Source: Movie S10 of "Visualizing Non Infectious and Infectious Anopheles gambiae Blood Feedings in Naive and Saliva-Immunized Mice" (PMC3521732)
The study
The authors let single female Anopheles gambiae mosquitoes bite the back skin of anaesthetised mice, and film the mouthparts inside the skin. They compare mosquitoes of different age and Plasmodium berghei infection status, and mice with or without immunity to mosquito saliva.

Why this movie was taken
It belongs to the basic description of how the mosquito probes and takes blood. A shaved flap of back skin, still attached on one side, lies on a slide on an inverted microscope; the mosquito, held in a small glass tube, bites through netting. A colour video camera records the view, single panel, with no fluorescent marker: red is the natural colour of blood. The authors score whether blood is taken from inside a vessel, from blood lying outside vessels, or both. The mosquito's age and infection status and the mouse's immune status are not stated for this movie. No clock or scale bar is visible in the two frames supplied; frame interval and magnification are not given.

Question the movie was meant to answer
What do the mouthparts do in the skin, and where are they relative to vessels and blood over time?

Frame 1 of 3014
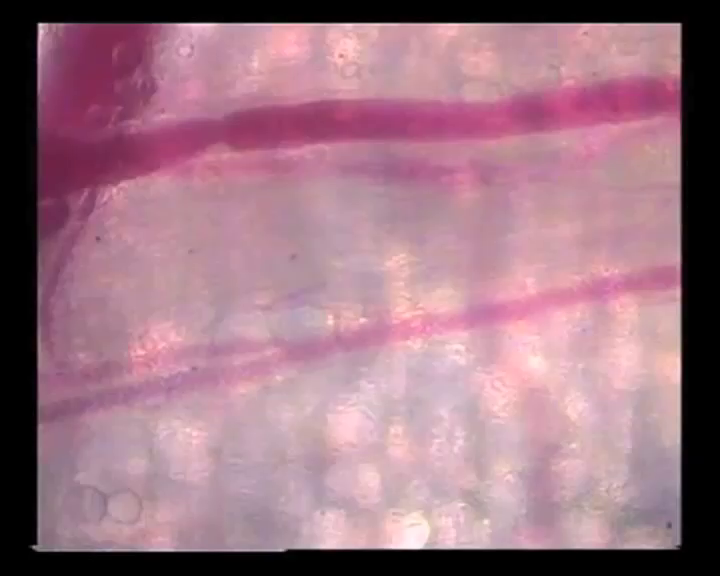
The living flap of mouse back skin is still perfused through its attached edge, and haemoglobin in packed red cells makes its vessels stand out from the pale connective tissue. A wide trunk gives off a broad branch that crosses the field, with a thinner, paler vessel alongside. A second, narrower vessel runs deeper into the field, also partly accompanied by a fainter one. The broad, dark vessels are probably venules and the thin companions arterioles, though one still frame shows neither flow direction nor wall structure. The scattered clear, round outlines are probably fat cells, or possibly bubbles.

The other half of the system is the mosquito. From other work, her flexible stylet bundle (fascicle) slides into skin while the labium folds outside; she probes repeatedly, releasing saliva that counters clotting, platelet aggregation and vasoconstriction. Pumps in her head then draw blood from inside a vessel or from a pool leaking out of a damaged one. The movie can show which source she uses.

For now the skin appears unbitten: I cannot identify a fascicle, the vessels look continuous, and blood remains within smooth margins with no obvious haemorrhage. A stylet out of focus or outside the field cannot be excluded.

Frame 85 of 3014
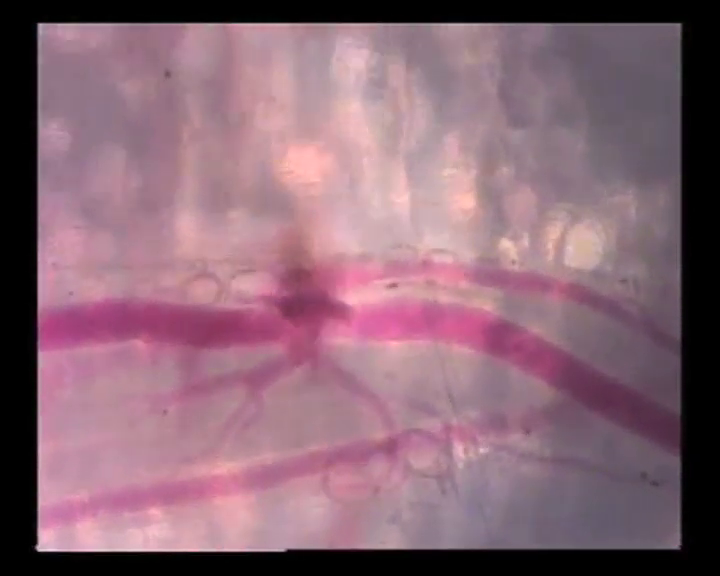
The mosquito's mouthparts have now almost certainly reached a vascular site. The view has moved to another patch of skin, where a dark, tapered structure, probably her fascicle, lies across a large vessel at the root of several fine branches. Its blurred upper part suggests that it comes obliquely from another depth. The earlier unbitten field is therefore no "before" picture for this site.

The sharp point then gives way to a broader dark-red patch with short arms along the vessel. This fits the fascicle bending or withdrawing while blood escapes from a punctured wall and collects around it; tissue being pulled with the stylets, or a change of focus, could look similar. The companion vessel also looks fuller near the bite, perhaps from refilling or blood spreading alongside it.

The trunk looks blood-filled on both sides, with no widespread haemorrhage. Overlap alone cannot show that the tip is inside the lumen, and I cannot see blood being drawn in, so this remains probing, not proven feeding.

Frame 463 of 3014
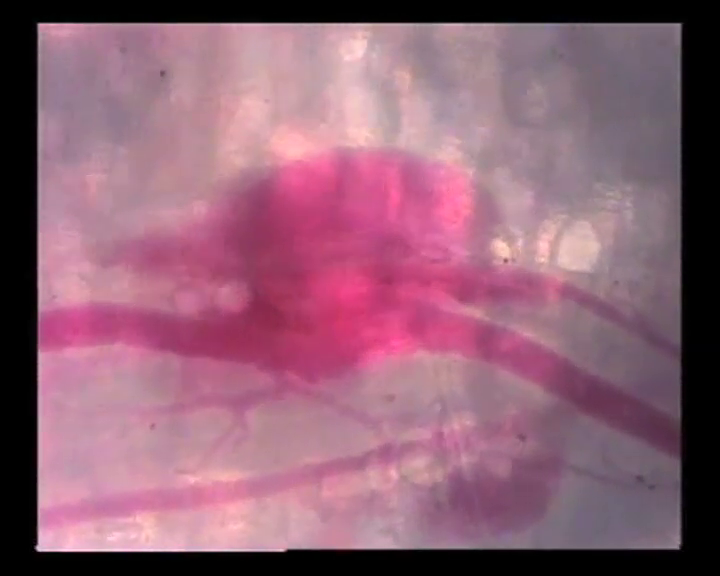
The mosquito has opened a vessel, and blood is escaping into the loose connective tissue faster than it is being removed or sealed off. The pool starts where her fascicle lay across the trunk, which strengthens the earlier puncture reading. It swells quickly into a dome, then grows more slowly, sending a tongue alongside the trunk; rising tissue pressure or a smaller leak could explain the slowing.

Meanwhile she keeps searching. The fascicle bends sharply and runs past the trunk as a long amber shaft, leaving a short dark spike at the bend that could be another stylet or the shaft's elbow. Where this spike meets the trunk, the vessel is indented and thins to a narrow strand, then fills out again as she moves on. She is probably pressing on or dragging the wall, and blood loss through the leak may add to the thinning. The fascicle then pulls back and points again at the trunk from the pool's edge. It is no longer distinguishable now, either hidden in blood or withdrawn. Salivary antihaemostatics probably help keep the leak open, though saliva is invisible here.

A second, growing haemorrhage appears beside the other vessel, from an unseen puncture or blood tracking between tissue layers. The fine branches look thinner, perhaps partly drained or compressed. With the trunk refilled and no visible drawdown of the pool, feeding remains unproven.

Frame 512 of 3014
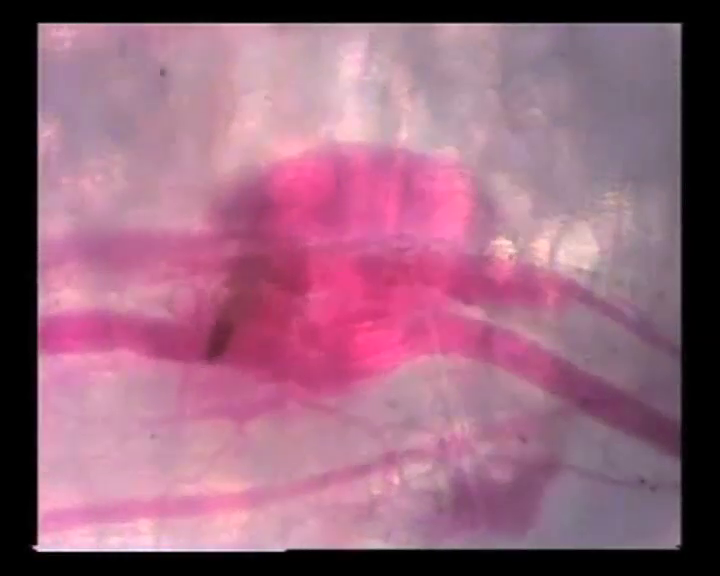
The mosquito is still working this site. Her fascicle, lost from view at the last note, reappears early in the interval as a dark, oblique, tapered shaft. It crosses the pool's flank and ends over the trunk, a little to one side of the original leak. Midway she draws it upright, moving the tip back by about a shaft's width, then tilts it out again to nearly the same spot. This is a small local stroke compared with her earlier long casts. She may be feeling for the lumen, pressing on the wall or sampling blood beside it; the overlap cannot separate these.

The dome barely enlarges while blood spreads sideways. The tongue quickly lengthens into a diffuse band parallel to the trunk, and a faint haze develops across the fine branches on the opposite side. Blood is probably following loose planes around the vessels, where resistance is low, although refilling of a companion vessel could contribute to the band. The second haemorrhage becomes more angular without clearly growing. The trunk remains filled and neither source visibly drains, so feeding is still unproven.

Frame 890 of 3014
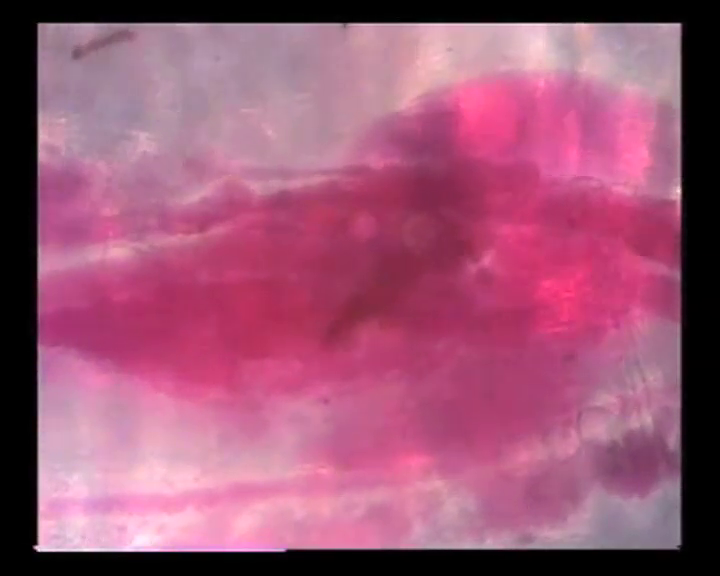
The mosquito has resumed searching while the bleed becomes a broad haemorrhage around the trunk. Her tip first edges past the trunk, then the shaft drops from view. It returns as a long amber fascicle running right through the pool and the unstained tissue beyond, far enough to reach, and probably cross, the second vessel. As she withdraws, that vessel is pulled into a bow toward the retreating tip and springs straight once she is clear. Her stylets therefore tug on the tissue, and apparently on this vessel, but no lumen is shown to be entered. The shaft disappears again, then returns as a short, dark length ending in the blood.

This reach and retreat fits continued searching and not stable feeding inside a lumen. Blood spreads much more sideways than into the dome. It forms a spindle that engulfs the trunk, and the earlier faint haze now fills much of the space over the fine branches toward the second vessel. Loose connective tissue probably splits most easily along the vessels. A pale haemorrhage beyond the second vessel is already there when that tissue comes into view late in her cast. It could come from this probe, an earlier puncture or blood tracking underneath. Leakage still outpaces any removal; she could be sipping from the pool, but intake is unproven.

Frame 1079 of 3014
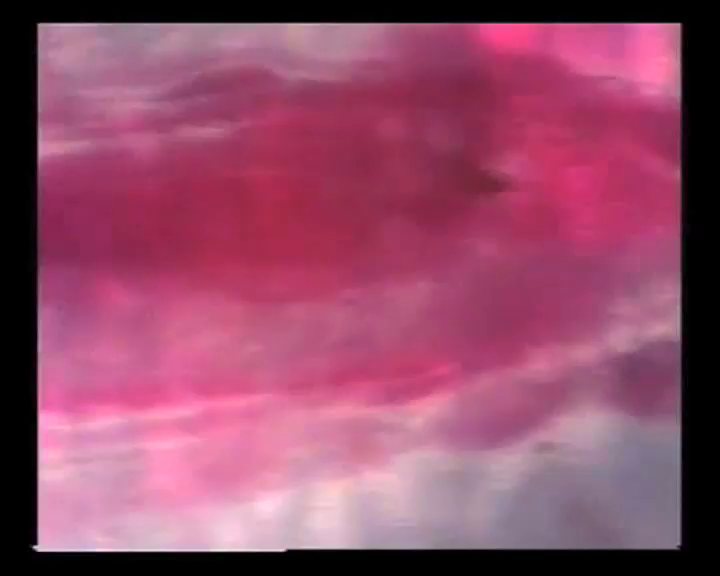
The mosquito makes another long cast to the second vessel. Her amber fascicle pushes steadily out of the pool, crosses the partly stained gap, and ends at that vessel's margin. It then pulls back quickly into the pool, drawing the bloody tissue beside the vessel up into a peak that follows the tip and drops back when it lets go. The bright patch seen at this moment is thus at least partly tissue tented by her stylets, as happened on her previous retreat.

The blood itself is not only displaced, however. After the tissue recoils, the strip along the vessel and the gap between the two vessels stay more strongly blood-stained than before the cast, while the pale tissue farther along hardly changes. She may have nicked this vessel or a small branch, adding a new leak; alternatively, her stylet track could have let blood run across from the main pool.

The fascicle next disappears from view, then a short dark point, probably its tip, emerges from the pool facing the other way. She has apparently turned to search elsewhere, so that brief contact was not sustained feeding. The main haemorrhage shows no clear drawdown.

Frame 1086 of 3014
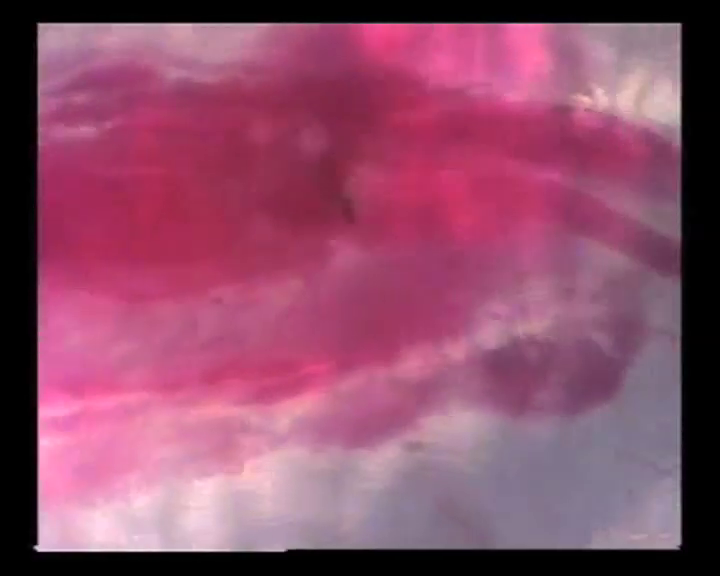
The mosquito is still redirecting her fascicle within the bloody tissue. Relative to nearby tissue landmarks, the short dark tip draws back slightly and swings from pointing along the trunk to pointing obliquely toward the second vessel. It looks narrower, perhaps because she retracted or bent it, or because blood hides more of the shaft. Such a quick turn fits continued searching better than stable feeding in a lumen.

The haemorrhage itself barely changes; the field has shifted along the skin and now shows more of its far end. Two blood-filled channels, probably the trunk and a companion or branch, leave the pool with fairly smooth margins and paler tissue between them. These vessels have not emptied or collapsed despite the leak, though flow is not resolved. A dark, rounded haemorrhage beyond the second vessel is now mostly in view, but its edge was already visible, so this is not new bleeding. Blood intake remains unproven.

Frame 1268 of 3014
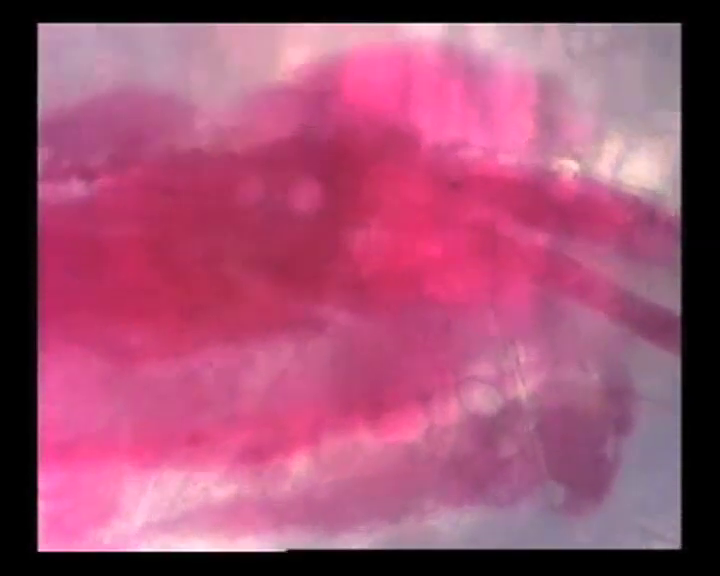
The mosquito sweeps her fascicle back and forth inside the pool, then withdraws it. Anchored at the same base, the short dark tip alternates between pointing straight toward the second vessel and slanting along the trunk. It swings at least eight times, often through 40 to 50 degrees, and reaches farthest toward the pool's margin on the late, straight strokes. It then shortens quickly and vanishes, either withdrawn or hidden at another depth. Such repeated sweeping from one spot is active local searching, or possibly stirring and sampling of the pooled blood, and not a steady dwell in a lumen.

The rounded outlines beside the shaft are pushed along on the straight strokes and recoil between them, more than tissue farther away. The wider skin also slides back as the tip is lost. She is therefore probably loading the tissue mechanically, though the preparation may also have been moved.

Blood beside the tip looks thinner and lighter. Drinking could do this, but so could stirring, sideways spread or a change in focus or light. Beyond the second vessel, the dark haemorrhage narrows as a stained band lengthens beside that vessel, suggesting blood is redistributing among rounded outlines, probably fat cells. The two outgoing channels remain filled, so the leak has not visibly emptied them.

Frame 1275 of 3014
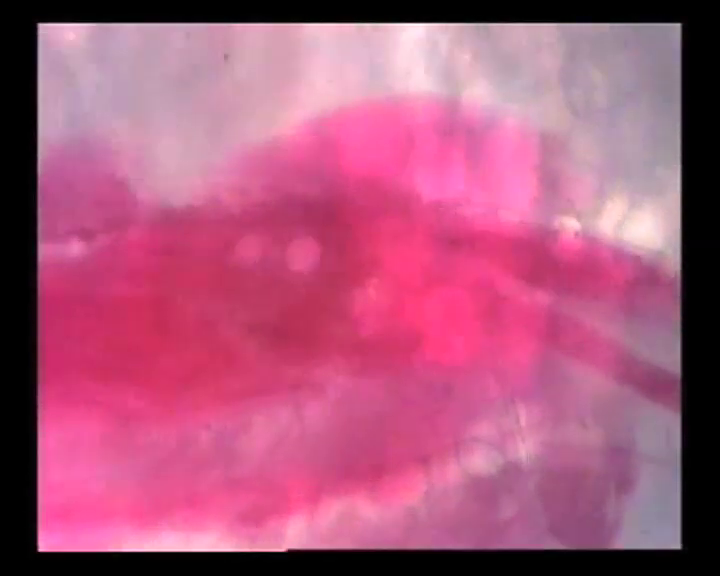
The bite site is in a brief lull: no fascicle can be made out in the pool or over either outgoing channel, so the mosquito has either withdrawn between probes or is working at a depth hidden by blood. The trunk, pool, fat-like outlines and second vessel all shift together by nearly the same amount, so the skin or the view has moved and blood has not flowed to a new place. Her pull on the tissue could contribute, but with no stylet visible, repositioning of the preparation is at least as likely.

The shift brings the dome's whole outer margin into view, still smooth and about the same size, so the leak is adding little here over this short time. The separate stain farther along the trunk looks shorter, with a paler gap beside the dome; a change of focus or tissue tilt explains this more easily than clearance so quickly. The channels stay filled and the pool shows no drawdown, giving no new sign of feeding.

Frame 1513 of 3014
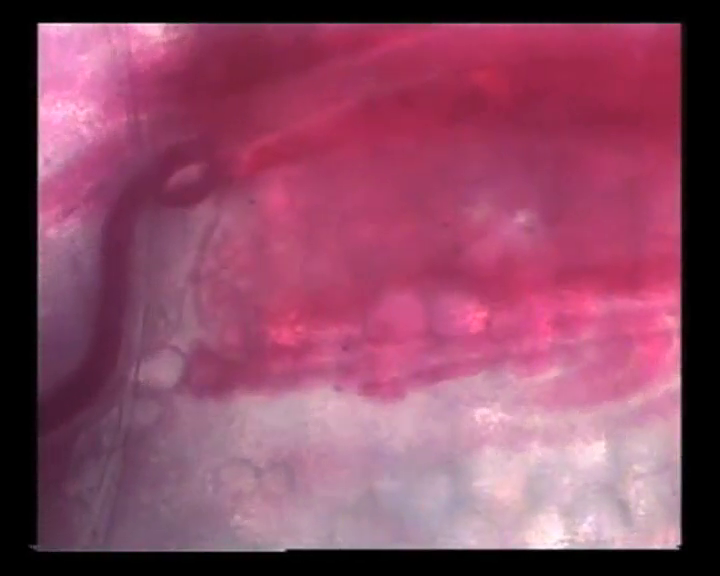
The haemorrhage now reads as a long sheet of blood held within loose tissue planes, and no active probing is visible. No fascicle can be identified in any view, so the lull noted earlier continues, although she could be working outside the field or hidden by blood. The view moves across the second vessel and then along to the opposite end of the bleed, so the newly seen areas are not fresh leakage.

On the second vessel's side, blood lies in separate strips and a rounded lobe divided by pale strands, next to unstained tissue. Connective tissue and fat cells probably partition and confine it. At the far end, a dark, smooth-edged vessel, probably a venule, curves away still filled; near the pool it surrounds a small pale gap, suggesting a branch that rejoins or overlapping vessels. This vessel has not collapsed, but filling alone does not prove flow. A brighter wedge of blood beside this loop could be a small vessel or thinner pooled blood. Nothing here shows feeding.

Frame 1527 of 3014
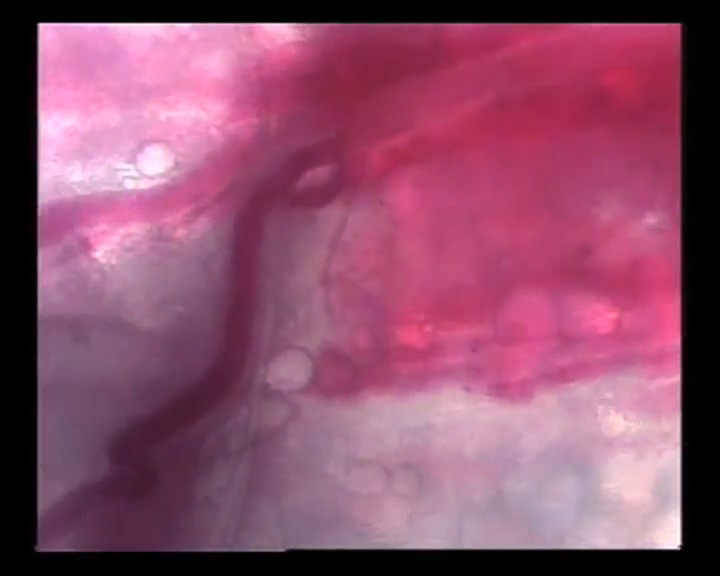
The skin beyond this end of the bleed still holds its blood inside vessels, and the mosquito shows no activity here. The known landmarks (the pale gap in the vessel, the round outlines, the haemorrhage's edge) all slide together, so the view is panning along the skin and the newly seen parts are not new events.

The dark vessel, probably a venule, continues well past the haemorrhage with smooth margins and pale tissue on both sides, then makes a sharp kink with a small bulge. That could be a tortuous bend, a branch junction or overlapping vessels; nothing suggests a fresh puncture. It stays filled, which fits a vessel that has not drained into the leak, though stagnant blood would look the same.

A paler band also runs out from the bleed, either a companion vessel or blood tracking along the loose sheath. The haemorrhage's own border, beside a fine thread-like vessel or fibre and a clear fat-like outline, does not advance. Feeding remains unproven.

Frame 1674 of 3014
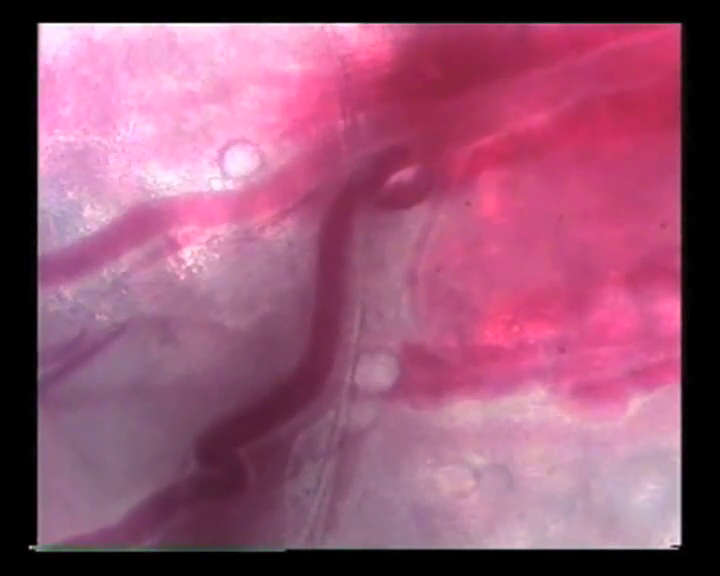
The bleed has stalled at this end, and no active bite can be seen. After a small shift of the view, the haemorrhage's border stays fixed against the clear, probably fat-cell outline and the edge of the pale tissue. Leakage here has probably nearly stopped because tissue pressure, confinement or clotting now balances it, though none of these can be separated.

The paler band leaving the bleed now shows smooth, parallel sides and an even width well into unstained tissue. That favours a companion vessel, probably an arteriole, over blood tracking along a sheath. The dark vessel beside it, probably a venule, keeps its calibre through the loop and kink, so neither is visibly draining into the pool or constricting.

Short, tapered dark streaks come into view beyond these vessels but never move on their own. They are more likely small vessels or fibres than a probing fascicle. Better focus probably explains the sharper fibre-like strand along the venule. Nothing shows feeding.

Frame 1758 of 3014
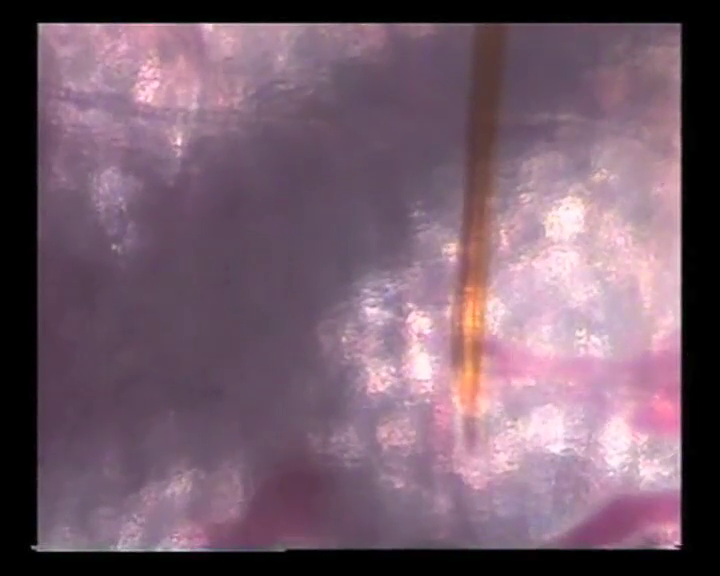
A mosquito's fascicle is now holding still in the skin, where earlier casts swept and bent. The recording jumps from the quiet, stalled edge of the bleed to a different patch of tissue, so I did not see this insertion and cannot tell whether it is the same bite or a new one. The amber, cuticular shaft runs nearly straight past fat-like tissue and fades just beyond its last bright stretch, where the tip probably dives out of focus. Its length and angle then stay constant. The broad shadow beside it is probably her body or head above the skin.

A faint blood-coloured band beside the distal shaft gradually becomes clearer and longer, reaching the shaft by the end. It could be a small vessel filling, a slight leak tracking along tissue, or a focus drift. No dome of blood forms as at the first puncture.

Such stillness is compatible with feeding or with a pause. No lumen is resolved around the tip and no blood can be seen moving in the shaft, so intake remains unproven.

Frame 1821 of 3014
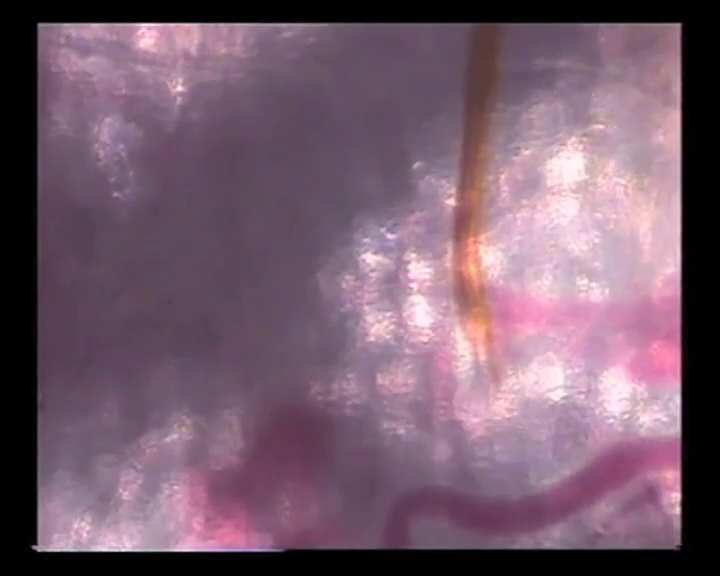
The mosquito ends her pause and steers again, so the stillness in the last note was not lasting, stable feeding. Early on, the tissue and fascicle shift together without the shaft going deeper; this is movement of the skin or view. After holding straight, the distal fascicle slowly bends toward the blood-coloured band while its upper shaft barely changes angle, and the tip comes out as a finer point. Flexing only the far end lets her sample nearby tissue without re-inserting; stylets sliding against one another probably help produce the bend.

The band becomes more strongly blood-stained where it meets the shaft. A slight leak or a filling small vessel could do this, though focus may contribute. The tip bends past the band rather than visibly entering it.

The shift also reveals more of a smooth, curved vessel, still filled and not reached by the tip; whether it is a venule or an arteriole cannot be told from this view. The rounded stain on the other side is likewise newly in view, not fresh bleeding. Intake remains unproven.

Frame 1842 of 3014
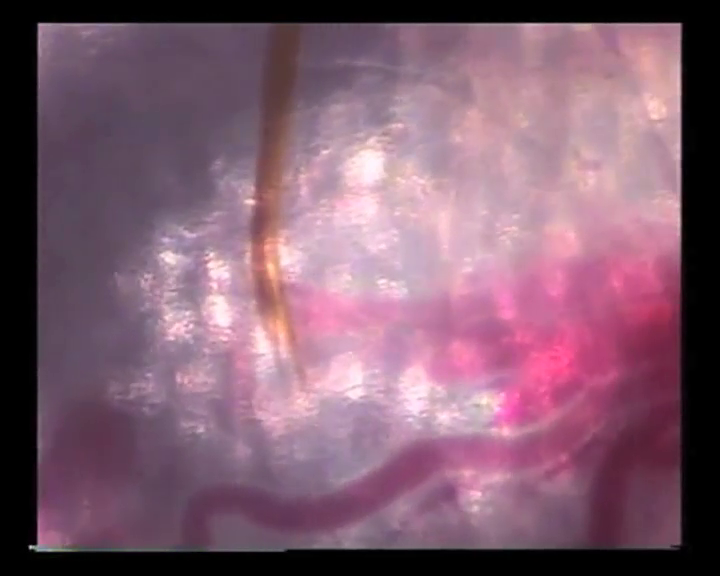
The mosquito holds her steered posture beside what now proves to be a substantial haemorrhage. The fascicle, fat-like tissue and smooth curved vessel travel together almost equally, so the skin or view has moved and she has not advanced. Her distal bend persists, and two fine strands become easier to tell apart near the tip. These may be separate stylets or the edges of the labrum, although better focus could reveal them without any sliding.

The blood-coloured band widens away from the shaft into a broad, uneven stain alongside the curved vessel. This favours a tongue of escaped blood over the small filling vessel suggested earlier, and means the leak here need not be slight. Most of the stain was outside the field before, so its growth and source remain unknown; it could be the original bleed.

The curved vessel stays filled with a smooth margin, a pale line, probably its sheath or a fibre, runs beside it, and another broad vessel comes into view. The tip lies near blood but in no resolved lumen, so intake remains unproven.

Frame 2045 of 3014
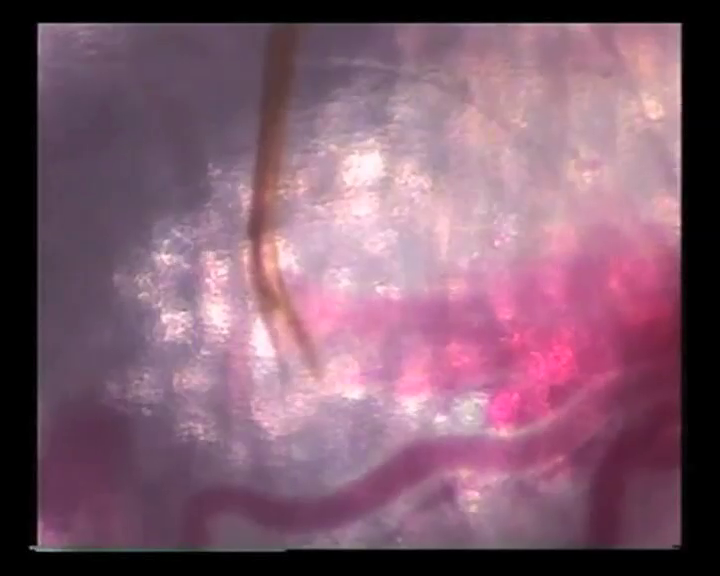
The mosquito is slowly steering the end of her fascicle toward the escaped blood while holding its base almost still. The skin landmarks barely move this time, so the bend is her own action rather than drift of the view. The distal part swings steadily toward the haemorrhage without gaining visible length, and the curve sharpens where the shaft enters the fat-like tissue. Such slow flexing fits local searching or tip placement better than her earlier long casts.

A faint straight strand remains behind as the darker strand bends away. It could be another stylet, which would fit stylets moving separately, or the edge of the track just left.

Blood staining deepens slightly between the tongue and the tip, probably from slow seepage through the tissue, although sharper focus on nearby round, fat-like outlines may exaggerate it. The smooth curved vessel keeps its calibre and the tip stays clear of it. She may be approaching pooled blood or an unseen small vessel, but intake remains unproven.

